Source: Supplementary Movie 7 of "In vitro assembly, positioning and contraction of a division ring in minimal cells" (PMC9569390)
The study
The authors put division proteins of the bacterium E. coli into giant lipid vesicles, either as purified proteins or made inside by cell-free expression, and test how they organise. No living cells are filmed. FtsZ is a filament-forming division protein, FtsA attaches it to the membrane, and in bacteria MinC, MinD and MinE control where FtsZ assembles.

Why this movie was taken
It is a field view of vesicles of various sizes in which all five proteins are made from DNA templates by the PURE cell-free system, with 50 g/L Ficoll70 as crowder, at 37 °C. Green is FtsZ-G55-Venus-Q56 and magenta is mCherry-MinC (colours as in the matching figure); FtsA, MinD and MinE are unlabelled. Single panel, confocal, apparently a maximum projection of a Z-stack. Recording began after 20 min at 37 °C. The clock is hh:mm:ss, from 00:00:00 to 02:13:00; 400 frames, so about 20 s apart. Scale bar 20 µm.

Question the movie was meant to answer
When all five proteins are made inside vesicles, how do the FtsZ and MinC signals, and the vesicles themselves, change over time, and does this differ between vesicles?

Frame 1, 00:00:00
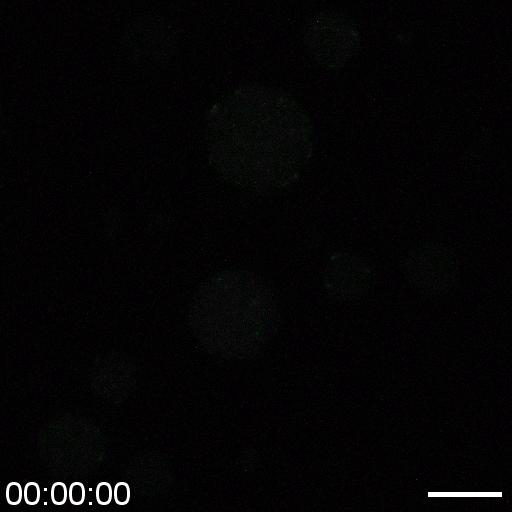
These giant vesicles are cell-sized lipid compartments, each carrying the PURE transcription-translation machinery, a crowder and DNA templates for five E. coli division proteins, so everything that organises here must first be made inside. In bacteria, FtsZ polymerises with GTP and FtsA anchors its filaments to the membrane. MinD binds membrane with ATP and recruits MinC, which antagonises FtsZ assembly, while MinE triggers MinD's release; their cycling produces waves or oscillations that keep FtsZ away from membrane rich in MinC. The experiment asks whether this circuit emerges from gene expression alone, and whether FtsZ structures then deform the membrane. FtsZ-Venus and mCherry-MinC report two of the proteins; FtsA, MinD and MinE must be inferred.

After 20 minutes at 37 °C, expression is probably still at an early stage: the vesicles are barely above background, and Venus and mCherry need time to mature, so protein may precede fluorescence. All look round, from a few micrometres to nearly 30 µm across, with no constriction. The faint signal is mostly diffuse, with a few brighter specks at the rims of the largest vesicle and some others, possibly early membrane-bound FtsZ clusters. No ring or Min pattern is resolved, and compression makes colour in the brightened view unreliable for separating the two reporters.

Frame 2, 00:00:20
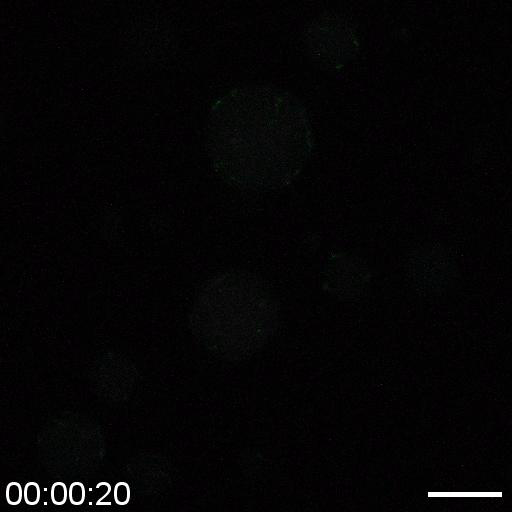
FtsZ is probably already gathering at the membrane in some vesicles, which supports the earlier reading of the rim specks as early FtsZ clusters. In the largest vesicle, FtsZ-Venus now stands out in short patches along several parts of the rim, faintly visible even without brightening, and two smaller vesicles show similar rim spots. The second-largest vesicle stays mostly diffuse, a first hint that vesicles differ, perhaps through uneven DNA or PURE loading or a different FtsA-to-FtsZ ratio.

Twenty seconds is short for protein synthesis and Venus maturation, so if the sharpening is real, it more likely reflects existing FtsZ polymerising and being anchored by FtsA, with Ficoll favouring bundling. One step this small could also be noise or compression, so growth needs confirming. No mCherry-MinC pattern can be distinguished, so nothing yet shows Min proteins shaping FtsZ, and the vesicles remain round.

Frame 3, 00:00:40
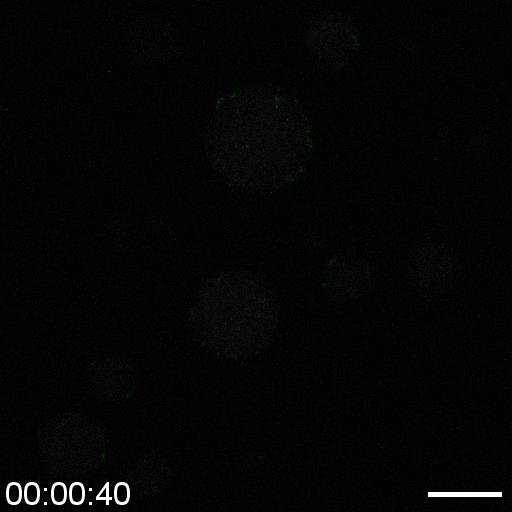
FtsZ clusters persist at the membrane of the largest vesicle, where patches at the upper left, upper right and right of the rim reappear in nearly the same places. That makes them more likely to be real membrane-bound assemblies than noise. In other reconstitutions, FtsZ subunits exchange within seconds while the filament bundle stays put, so a steady patch probably still turns over, with FtsA holding it to the lipid.

Patches at the lower rim differ from 20 s ago, weaker on one side and stronger on the other, but this is within frame-to-frame flicker, as are the rim spots in the smaller vesicles. The patches show no clear further gain, so the sharpening noted earlier is not confirmed as growth. The second-largest vesicle remains mostly diffuse, keeping the difference between vesicles. No mCherry-MinC pattern or membrane deformation is visible, so Min control of FtsZ remains undetected.

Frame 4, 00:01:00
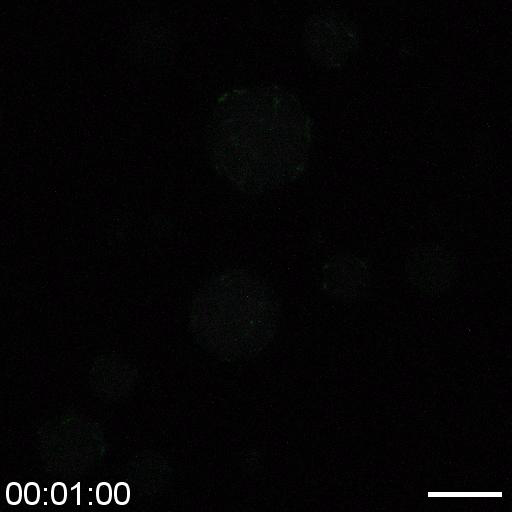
The system did not visibly change in these 20 seconds, and that stability is itself informative. FtsZ-Venus still marks the same stretches of membrane in the largest vesicle, now for several consecutive frames, so these assemblies outlast the seconds-scale subunit exchange known from other reconstitutions. They neither travel around the rim nor vanish and return, as might be expected if strong Min waves were already sweeping FtsZ off the membrane. Probably MinC, MinD and MinE are still too scarce or not yet cycling, though slow or weak Min activity could go unseen at this signal level.

The large vesicle at the lower edge of the group again has rim signal on one side, which makes membrane-bound FtsZ there more plausible, while its other specks shift within flicker. The second-largest vesicle remains mostly diffuse, with only a few uncertain specks. No mCherry-MinC pattern is resolved, and all vesicles stay round, so any FtsZ present is not visibly bending the membrane.

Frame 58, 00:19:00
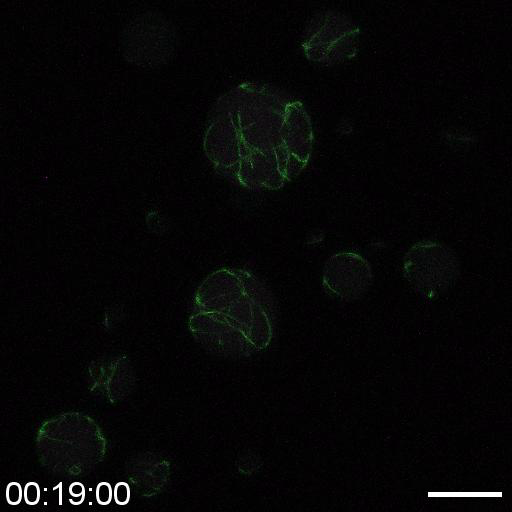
The vesicles have made enough FtsZ and FtsA for the early clusters to give way to long filament bundles. In the largest vesicle, FtsZ-Venus now forms a branched, joined network, and most other vesicles carry bundles or arcs. FtsA probably anchors them: many follow the rim, and those crossing the interior are probably on the near or far membrane, flattened by projection. Ficoll crowding likely promotes the bundling.

The second-largest vesicle now has looping bundles, so its earlier diffuse look was probably a delay in assembly rather than a lasting difference. One vesicle near the top stays diffuse, perhaps with too little FtsZ or FtsA.

Over the last minute, the large networks kept their layout with small local shifts, while arcs in one small vesicle moved along its rim, through bundle rearrangement or vesicle rotation. No mCherry-MinC wave is resolved, so Min control remains undetected. The vesicles stay round, so even these bundles do not visibly constrict the membrane.

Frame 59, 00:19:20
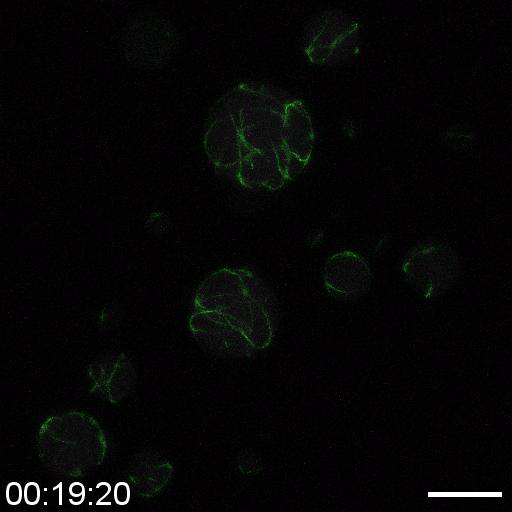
The FtsZ networks hold their architecture over these 20 seconds, with only small local shifts. In the two largest vesicles, FtsZ-Venus marks the same branches, loops and junctions as before. In other reconstitutions, subunits turn over within seconds, so these bundles probably keep exchanging FtsZ while FtsA anchoring and lateral association preserve their paths.

Smaller vesicles show slightly more change: in the one with crossing bundles, a long strand beside the junction is now clearer and the short strands around it have shifted. Bundle sliding or bending, or slight rotation of the vesicle, could explain this, and it is too little to show growth. The small loop at the bottom of the lower-left vesicle now looks more like a patch, but one frame cannot show whether it closed or tilted.

The vesicle near the top is still mostly diffuse. No mCherry-MinC wave or FtsZ clearance is visible, and no vesicle is constricted.

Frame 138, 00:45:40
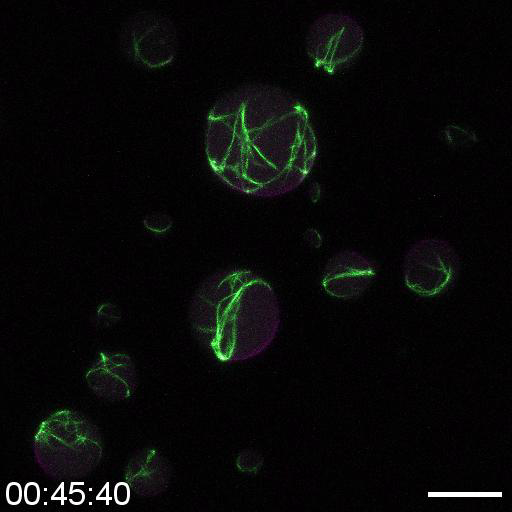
The vesicles now show Min self-organisation working against FtsZ, and each started at its own time. In the second-largest vesicle, mCherry-MinC became patterned at about 27 minutes. Its FtsZ loops were gathered into a thick bundle within about 80 seconds, and MinC then alternated between the membrane on either side of that bundle, roughly once a minute, before settling on one flank by about 36 minutes. So this bundle formed under oscillation and is now kept beside a nearly static Min pattern, perhaps because the MinD-to-MinE ratio changed as expression continued.

In the largest vesicle, no pattern is seen until 43:40, when MinC appears on the upper membrane within one 20-second step, then alternates with the lower membrane. The cycle is about 45 s, though sparse sampling could disguise a faster rhythm or a rotating wave. FtsZ-Venus strands near the poles rearrange at once while the main network persists, as if the Min proteins trim exposed filaments faster than they dissolve thick bundles.

In the lower-left vesicle, the FtsZ mesh and a MinC zone have begun to turn together, through vesicle rotation or a travelling wave. The vesicle near the top now has arcs, so it was delayed rather than unable to assemble FtsZ. A mid-sized vesicle is drawn out by about a fifth along its straightened bundle, but none is clearly constricted.

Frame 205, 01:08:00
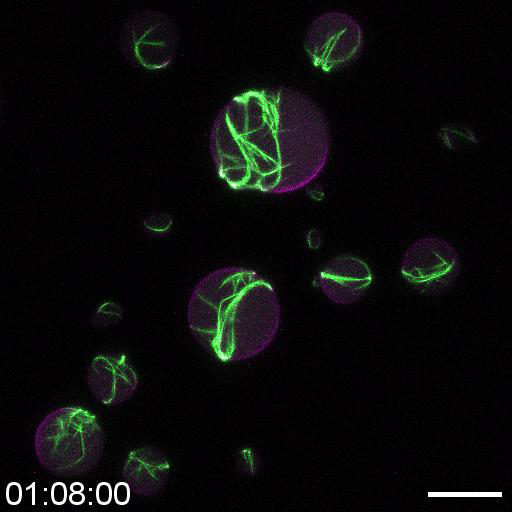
Min self-organisation now dominates FtsZ placement in the largest vesicle. FtsZ-Venus has left roughly half the membrane and condensed into a thick, branched network spanning the other half and middle. mCherry-MinC alternates between the two ends across it, returning to its starting side in about 60 s, so the axis has turned since 45 minutes and the 40 s estimate need not still hold. Strands at the network's outer edge thin when MinC visits and recover afterwards, whereas the core persists. Probably repeated MinC exposure removes FtsZ from the poles while the released subunits rejoin sheltered bundles.

This vesicle is also slightly drawn out along that axis, flattened beside the bundles, and its outline shifts toward the MinC-rich end, suggesting a pliable membrane but not division.

In the second-largest vesicle the bundle is nearly unchanged, with steady MinC now on both flanks, supporting a more static Min pattern. The mid-sized vesicle's straight bundle has turned and spans its width, with a tiny protrusion at one end, possibly a bud or a neighbouring vesicle.

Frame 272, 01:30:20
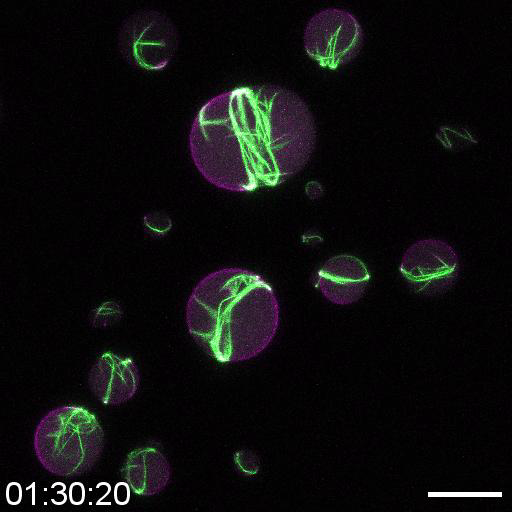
FtsZ in the largest vesicle has been gathered from half the membrane into a multi-stranded band across its middle, crosswise to the Min axis. mCherry-MinC still alternates between the ends, returning in about 62 s, so both poles are visited while the middle is probably lowest in MinC on average, the same logic that centres FtsZ in E. coli. Clearance is incomplete: a T-shaped branch at one end and a few faint strands at the other survive repeated visits, with no consistent dimming when MinC arrives.

The vesicle is now almost a fifth longer than wide, and it shifts toward the MinC-rich end in each cycle. The transmitted-light recording of this same vesicle (Supplementary Movie 8) shows small inward kinks on both sides where the band meets the outline, under 1 µm deep. So the belt probably pinches the membrane slightly, but there is no deep constriction.

The second-largest vesicle keeps its bundle and MinC on both flanks without visible oscillation; the band formed while MinC alternated but does not need it to persist. In the small vesicle beside the timestamp, an FtsZ cap and the MinC zone opposite it have been turning together since about 78 minutes, keeping the two apart. The straight-bundle vesicle keeps its tiny protrusion, now with FtsZ reaching toward it, favouring an attached structure over a chance neighbour.

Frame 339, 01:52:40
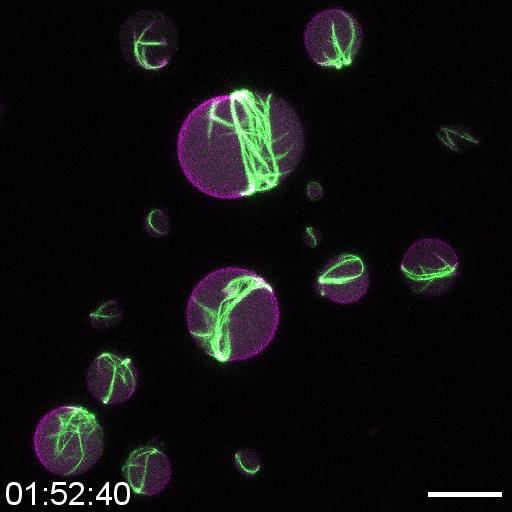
Min oscillation still keeps FtsZ in a crosswise band in the largest vesicle, now somewhat denser after 22 minutes of repeated sweeps. mCherry-MinC returns to the same end after roughly 75 s, slower than before. The T-shaped branch outside the band kept its size through many visits, but late in the last one it suddenly shrank to about half, then returned within 20 s as MinC left, and it now shortens slightly as MinC comes back. Disassembly followed by regrowth from the band is possible. However, the vesicle rounded up in the same moment, so the strand may instead have folded against the band as the lobe beneath it swelled.

The vesicle alternates between nearly round and about a fifth longer than wide, with the lobes on either side of the band trading size as MinC switches ends. This elongation is reversible. Min proteins reversibly deform giant vesicles in other reconstitutions (PMC7986748), so their membrane binding is a likely driver, acting on a pliable vesicle belted by FtsZ. The transmitted-light recording of the same vesicle still shows shallow kinks at the band, with no sign that they deepen.

The second-largest vesicle barely changes. The straight bundle elsewhere opened into a teardrop loop between 97 and 100 minutes, through bundle rearrangement or vesicle rotation, and its tiny protrusion persists.

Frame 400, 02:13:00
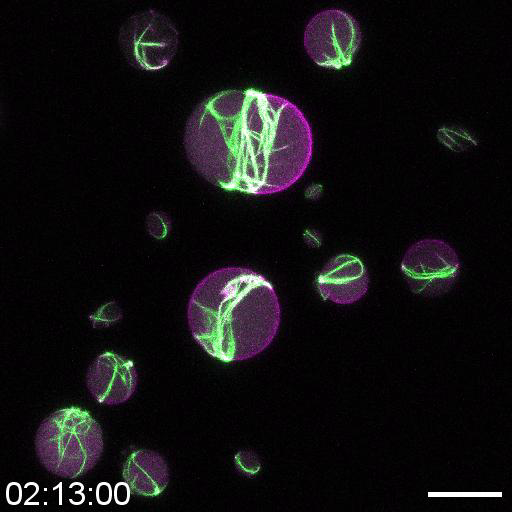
Min oscillation in the largest vesicle still confines most FtsZ to a crosswise band, but the confinement has loosened. mCherry-MinC returns to the same end after about 70 s. The FtsZ-Venus band is wider and more open, and the side branch is now an arched strand joined to it, which thins but survives a MinC visit. Fine strands between arch and band fade with that visit and recover as MinC leaves, so the exclusion is dynamic but incomplete. Possibly continued FtsZ synthesis or bundling outpaces disassembly.

MinC signal overlaps the bundles on whichever side it visits, consistent with its known binding to FtsZ, although projection adds overlap. In the second-largest vesicle, a new rhythm began at about 117 minutes: MinC gathers on the bundle's hooked end, leaves, and returns every 4 to 5 minutes, while the membrane away from the bundle tends to dim as the hook brightens. So MinC probably shuttles between membrane and bundle, and the thick bundle outlasts each load.

The lower-left vesicle lost its MinC rim between about 118 and 123 minutes, its MinC becoming diffuse while its FtsZ mesh remained, so a fixed Min pattern can also collapse. Several other vesicles barely change. The largest remains drawn out, with only shallow kinks at the band in its transmitted-light recording: FtsZ is positioned and the membrane deformed, but no vesicle has divided.

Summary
The circuit builds itself from genes. FtsA probably anchors FtsZ filaments to the membrane, while MinD–MinE cycling carries MinC and clears FtsZ where it gathers. MinC need not act alone, since MinDE waves pattern FtsA-anchored FtsZ without it in other reconstitutions (PMC9262947). FtsZ-Venus first marked a few rim patches (0–1 min), then branched bundles by 19 min, in round vesicles with no Min pattern. The second-largest vesicle switched first: from about 27 min its loops became a thick bundle within about 80 s, with mCherry-MinC alternating on either side until about 36 min. In the largest, oscillation began at 43:40 within one 20 s step. By 68 min FtsZ had left about half its membrane, and from about 78 min it formed a band crosswise to the Min axis. The Min cycle slowed from about 45 s to 60 s (68–90 min) and 70–75 s (113–133 min). Some exposed strands thinned during MinC visits, while thick bundles persisted. The vesicle lengthened, and its outline swung with each cycle. By 133 min the band had loosened and remained overlapped by MinC. No vesicle divided.

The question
The movie answers this partly. FtsZ goes from patches (0–1 min) to bundle networks (19 min) and condenses once MinC becomes patterned, at about 27 min in one vesicle and 43:40 in another. Vesicles clearly differ. The largest keeps oscillating and has a central band. The second-largest oscillated early, became static, then from about 117 min loaded and unloaded MinC on its bundle every 4–5 min. The lower-left held a fixed MinC rim that collapsed at 118–123 min. In one small vesicle, an FtsZ cap and MinC zone turned together from about 78 min. One near the top assembled FtsZ late. Most stayed nearly round; the largest cycled between nearly round and about a fifth longer than wide, and its transmitted-light recording (Supplementary Movie 8) shows only shallow kinks at the band. The kymograph shows timing only for the largest vesicle. Unlabelled FtsA, MinD and MinE, projection, 20 s sampling and the lack of a no-Min control in this movie leave the causes of these differences and of deformation open.

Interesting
Oscillation starts abruptly and at different times. Long-stable FtsZ strands are lost within a few frames, near 27 min in one vesicle and 44 min in another, suggesting that slowly rising Min levels cross a threshold that each vesicle reaches separately. I am sure of the abruptness, though rotation could contribute to strand loss; the threshold is a guess. Varying minD and minE DNA doses, with faster imaging, would test it.

The largest vesicle changes shape with the Min cycle, shifting toward its MinC-rich end. Min proteins reversibly deform giant vesicles elsewhere (PMC7986748), so periodic membrane binding may change tension or curvature around an FtsZ belt. The shape change is certain, its cause not. Omitting FtsZ, or using a MinC that cannot bind FtsZ, across different osmotic conditions would separate the contributions.

MinC repeatedly loads onto one end of a thick bundle in the second-largest vesicle and leaves again (117–133 min), several times slower than the membrane oscillation next door. The bundle may act as a MinC store that fills and empties, while bundling protects the FtsZ. I am sure of the pulses; the mechanism is a guess. Photobleaching both reporters in single optical planes, with and without Ficoll, would test it.

